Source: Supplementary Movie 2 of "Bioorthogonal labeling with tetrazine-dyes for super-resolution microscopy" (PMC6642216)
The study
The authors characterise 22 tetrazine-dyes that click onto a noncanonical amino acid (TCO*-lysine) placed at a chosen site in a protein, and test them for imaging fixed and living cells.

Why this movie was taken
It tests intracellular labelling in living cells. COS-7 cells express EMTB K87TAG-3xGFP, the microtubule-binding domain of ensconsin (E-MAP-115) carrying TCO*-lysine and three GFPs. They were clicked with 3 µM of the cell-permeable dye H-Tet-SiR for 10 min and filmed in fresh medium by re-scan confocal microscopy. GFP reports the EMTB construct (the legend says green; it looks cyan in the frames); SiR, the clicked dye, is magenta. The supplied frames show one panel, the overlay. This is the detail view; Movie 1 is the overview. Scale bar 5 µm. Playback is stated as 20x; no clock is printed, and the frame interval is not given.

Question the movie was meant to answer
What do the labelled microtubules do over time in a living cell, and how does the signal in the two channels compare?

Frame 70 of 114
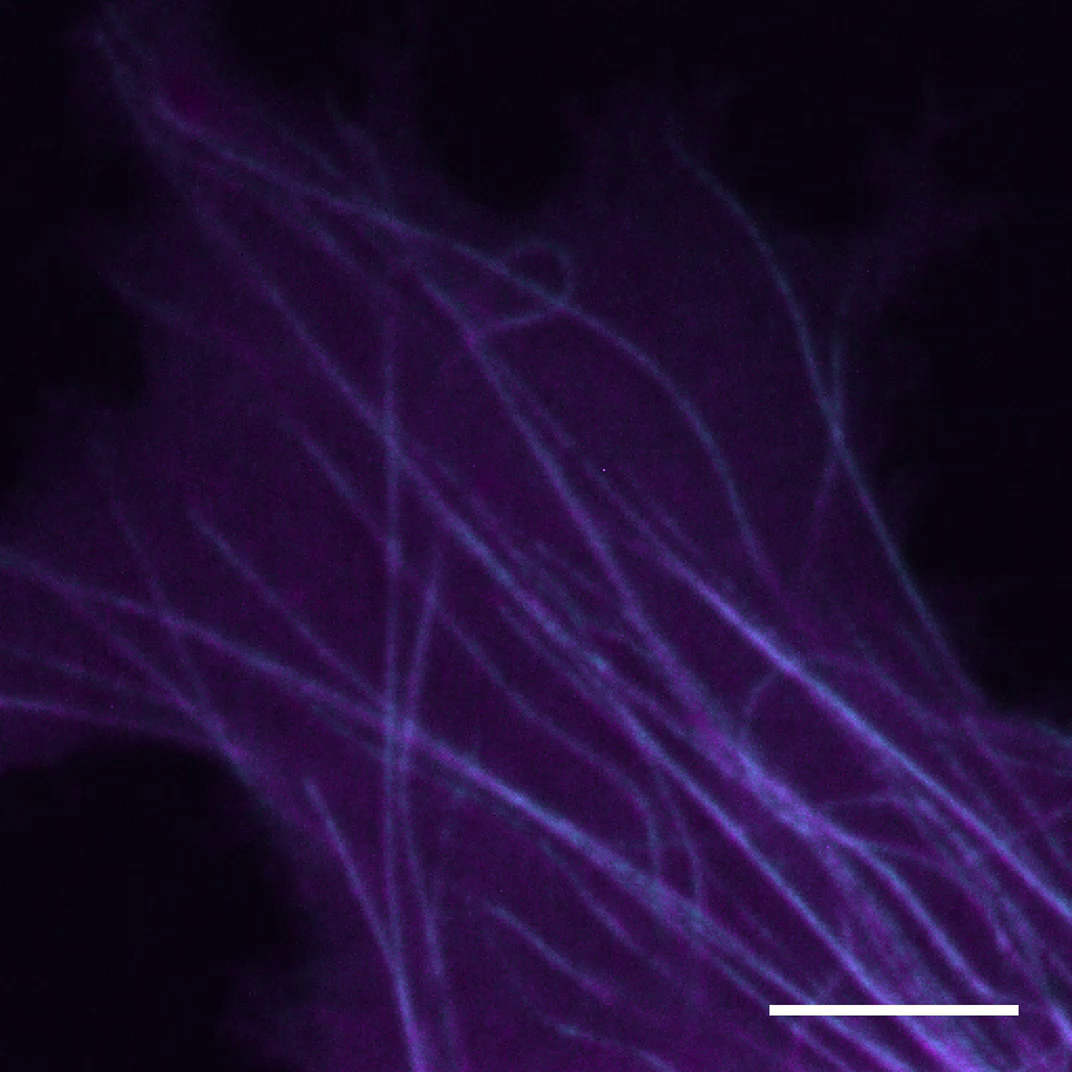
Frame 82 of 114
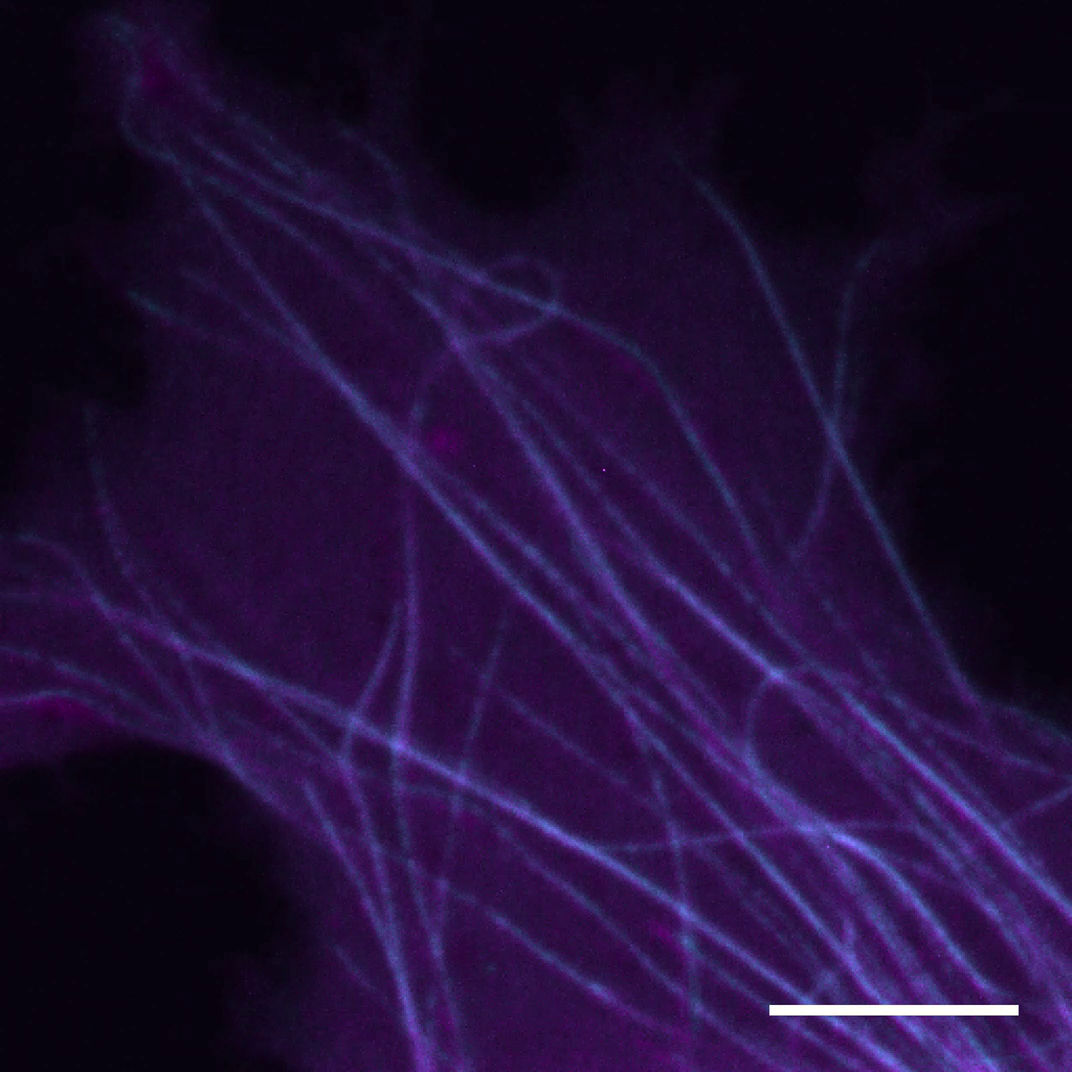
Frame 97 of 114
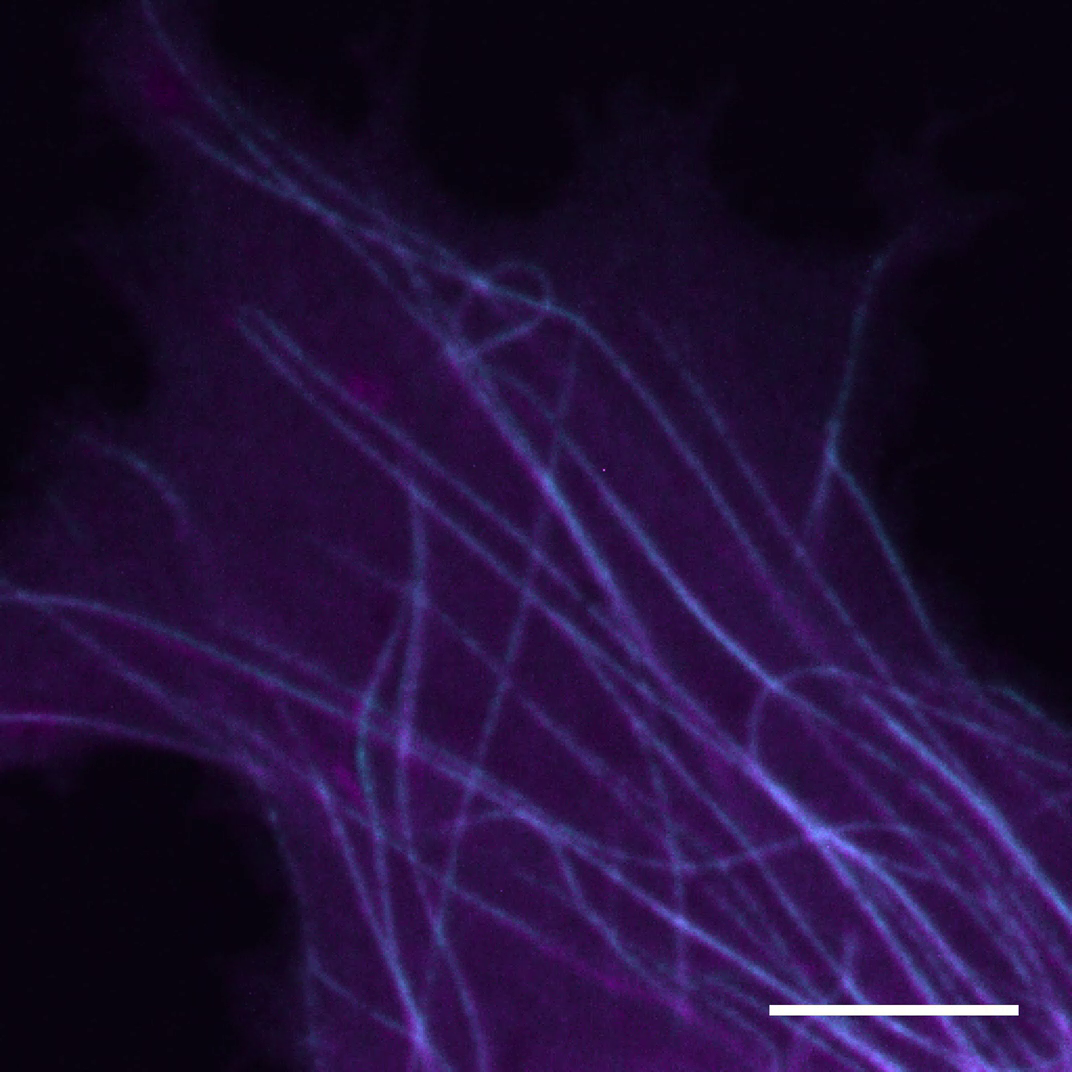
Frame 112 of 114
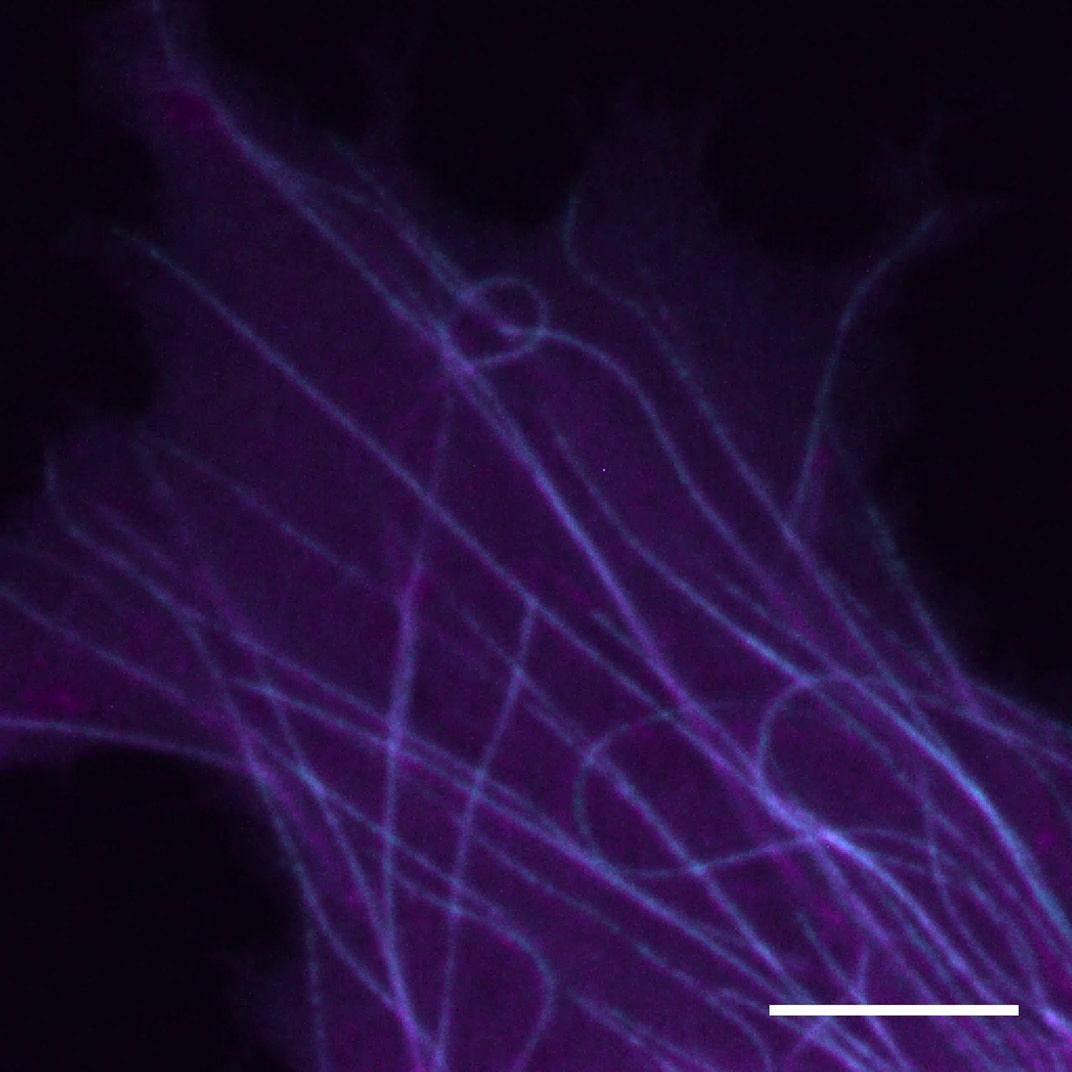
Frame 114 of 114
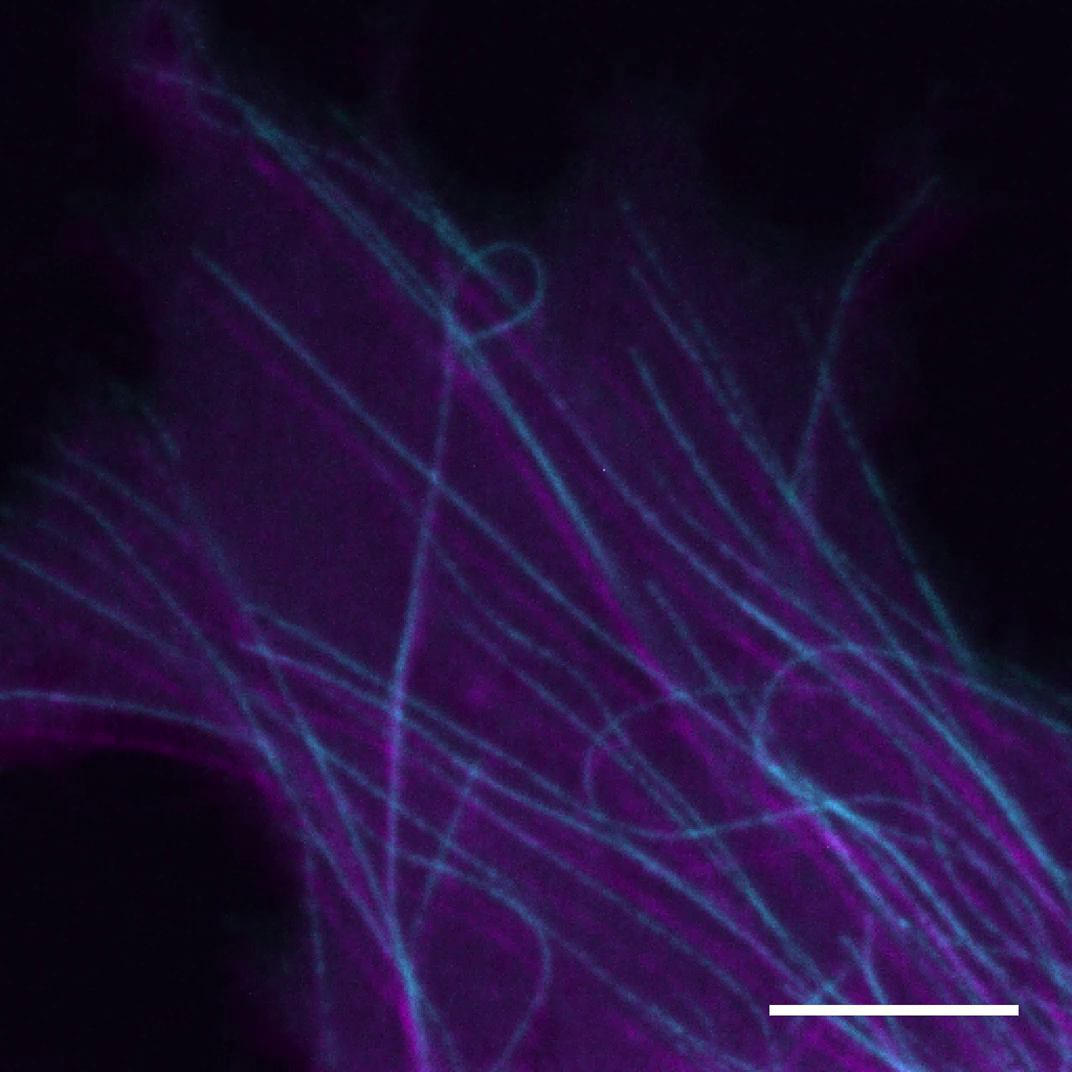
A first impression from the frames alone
A parked GFP-excluding organelle appears to be picked up by a microtubule that has just grown to reach it. The SiR-only body stays almost still beside the diagonal bundle from about frames 91 to 104. In this window an interior near-vertical microtubule lengthens toward the margin, mainly after frame 102. From about frame 108 the body leaves its place and is next seen lying on that microtubule, about 4 µm closer to the cell body. The order (park, filament arrival, inward run) looks like search-and-capture of cargo by a growing plus end followed by a dynein-type run, which is known for other cargoes. It would also mean the EMTB-decorated lattice supports end capture or track switching. This is a single event, and the capture step itself is inferred.

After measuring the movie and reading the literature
Organelle changes tracks as its microtubule shrinks away
In a single event, a small dye-stained body parked beside one microtubule left about when that microtubule's end shrank past it and then ran inward along a crossing microtubule; no growing tip was seen to touch it, so capture by an arriving tip is not shown.

The question is whether a parked organelle was picked up by a microtubule that had just grown to reach it. This is one event in one cell, and the tests that would decide cause (many departures against time-shuffled end passages, a lysosome marker, dynein inhibition, 3D imaging) could not be run.

The body is real: bright in SiR, dark in GFP, nearly still beside a diagonal microtubule from frame 91 to 103. It later runs inward along a near-vertical microtubule, about 4.3 µm between frames 109 and 113, at 1.0-1.2 µm per frame.

The middle step, arrival of a growing tip, is not shown. In SiR a strand already crosses the gap in frames 90-94 and 99-100, above all or nearly all of 210 empty controls, and GFP shows it clearly at 82. Against this, GFP does not confirm the strand in 90-94 (except weakly at 91) or in 99-100, and SiR drops to control level in 104-107 before both channels recover by 108-110. A last-moment regrowth therefore remains possible. But at 105-108 the strand is 1-1.2 µm from the body, no end touches it, and of four gap occupations only the last was followed by an inward run.

A second event was missed. The diagonal microtubule beside the body was itself shrinking, and its end passes the body's position between 108 and 109, the interval in which the body leaves. Before that the body had crept about 0.7 µm inward along the old diagonal. By 110 it lies beside the crossing strand. The simplest account is a change of track while the old track disappears. The coincidence is seen; cause is not. The same body moved about 1.2 µm outward on its own at 84-86, and passages of shrinking ends without departure were not counted.

Matching Supplementary Fig. 12a to frames 43-59 suggests roughly 3 s per frame (inference), so the run is about 0.35-0.4 µm/s, ordinary for motors. Dynein and organelle identity are untested.

The source passages, Fig. 9 and Supplementary Fig. 12 describe microtubule growth and shrinkage only. Pause-and-switch of endolysosomes at intersections is published (PMC5482975), and transfer from a microtubule end to a neighbour has been modelled (PMC7873188). Plus-end capture is an established model (PMC8633829) that this event does not demonstrate. What is left is one coincidence with a shrinking track. Neither other movie could be scored.

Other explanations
1. Search-and-capture by the growing tip (first reader), 0.2. For: strand clear in GFP at 108, departure at 108-109; SiR weak in 104-107 allows fresh regrowth; earlier occupation in 90-94 and 99-100 rests on SiR alone. Against: strand 1-1.2 µm away at 105-108; no contact seen; the body already creeping inward; only 1 of 4 gap occupations was followed by an inward run.
2. Independent motor restart, or detachment and diffusion, with coincidental end events, 0.15. For: outward move in 84-86. Against: straight 4-step run begins at once.
3. Towed or pushed by the shrinking end, 0.05. For: body and end are at similar positions along the old path in 109. Against: about 0.6 µm apart sideways, and they then go different ways.
4. Different objects or a focus change, 0.05. For: dim SiR in 108-109; GFP sharpness rises from 5.2 at 108 to 6.0 at 109. Against: a SiR-positive spot is followed in every frame and a GFP hole is seen at 112-113.

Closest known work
Nearest: PMC5482975 (opened): endolysosomes pass, pause, switch or reverse at microtubule intersections. Same: pause, then transfer to a crossing microtubule. Left as new: only the coincidence with a visibly shrinking old track, in 1 event.
PMC7873188 (opened): synaptic vesicle precursors pause at microtubule ends until they detach and re-attach to a neighbour; a model of C. elegans axons. Same: end of track, then transfer. Differs: a model, not a filmed shrinking end.
PMC8633829 (opened): theory of retrograde cargo capture at dynein-rich plus ends, capture range 0.2 µm; here the measured separation was about 1 µm.
Abstracts only: PMC3712912, PMC7649786, dynein cargo motility from plus ends; PMC5413349, dynein tracks growing and shrinking ends in vitro.

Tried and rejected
A straight-line ridge test missed the curved strand; replaced by a curved-path test with 210 empty controls that detects the visible strand at 82 and 110-113. Whole-frame spot detection was dominated by the dense bundle, so no base rate. Automatic end detection along the diagonal failed because the lower diagonal enters the window; ends were read from straightened strips. Tracking before 76 was unreliable. The sub-pixel channel-shift test errored and was not repeated. Frame 114 discarded.

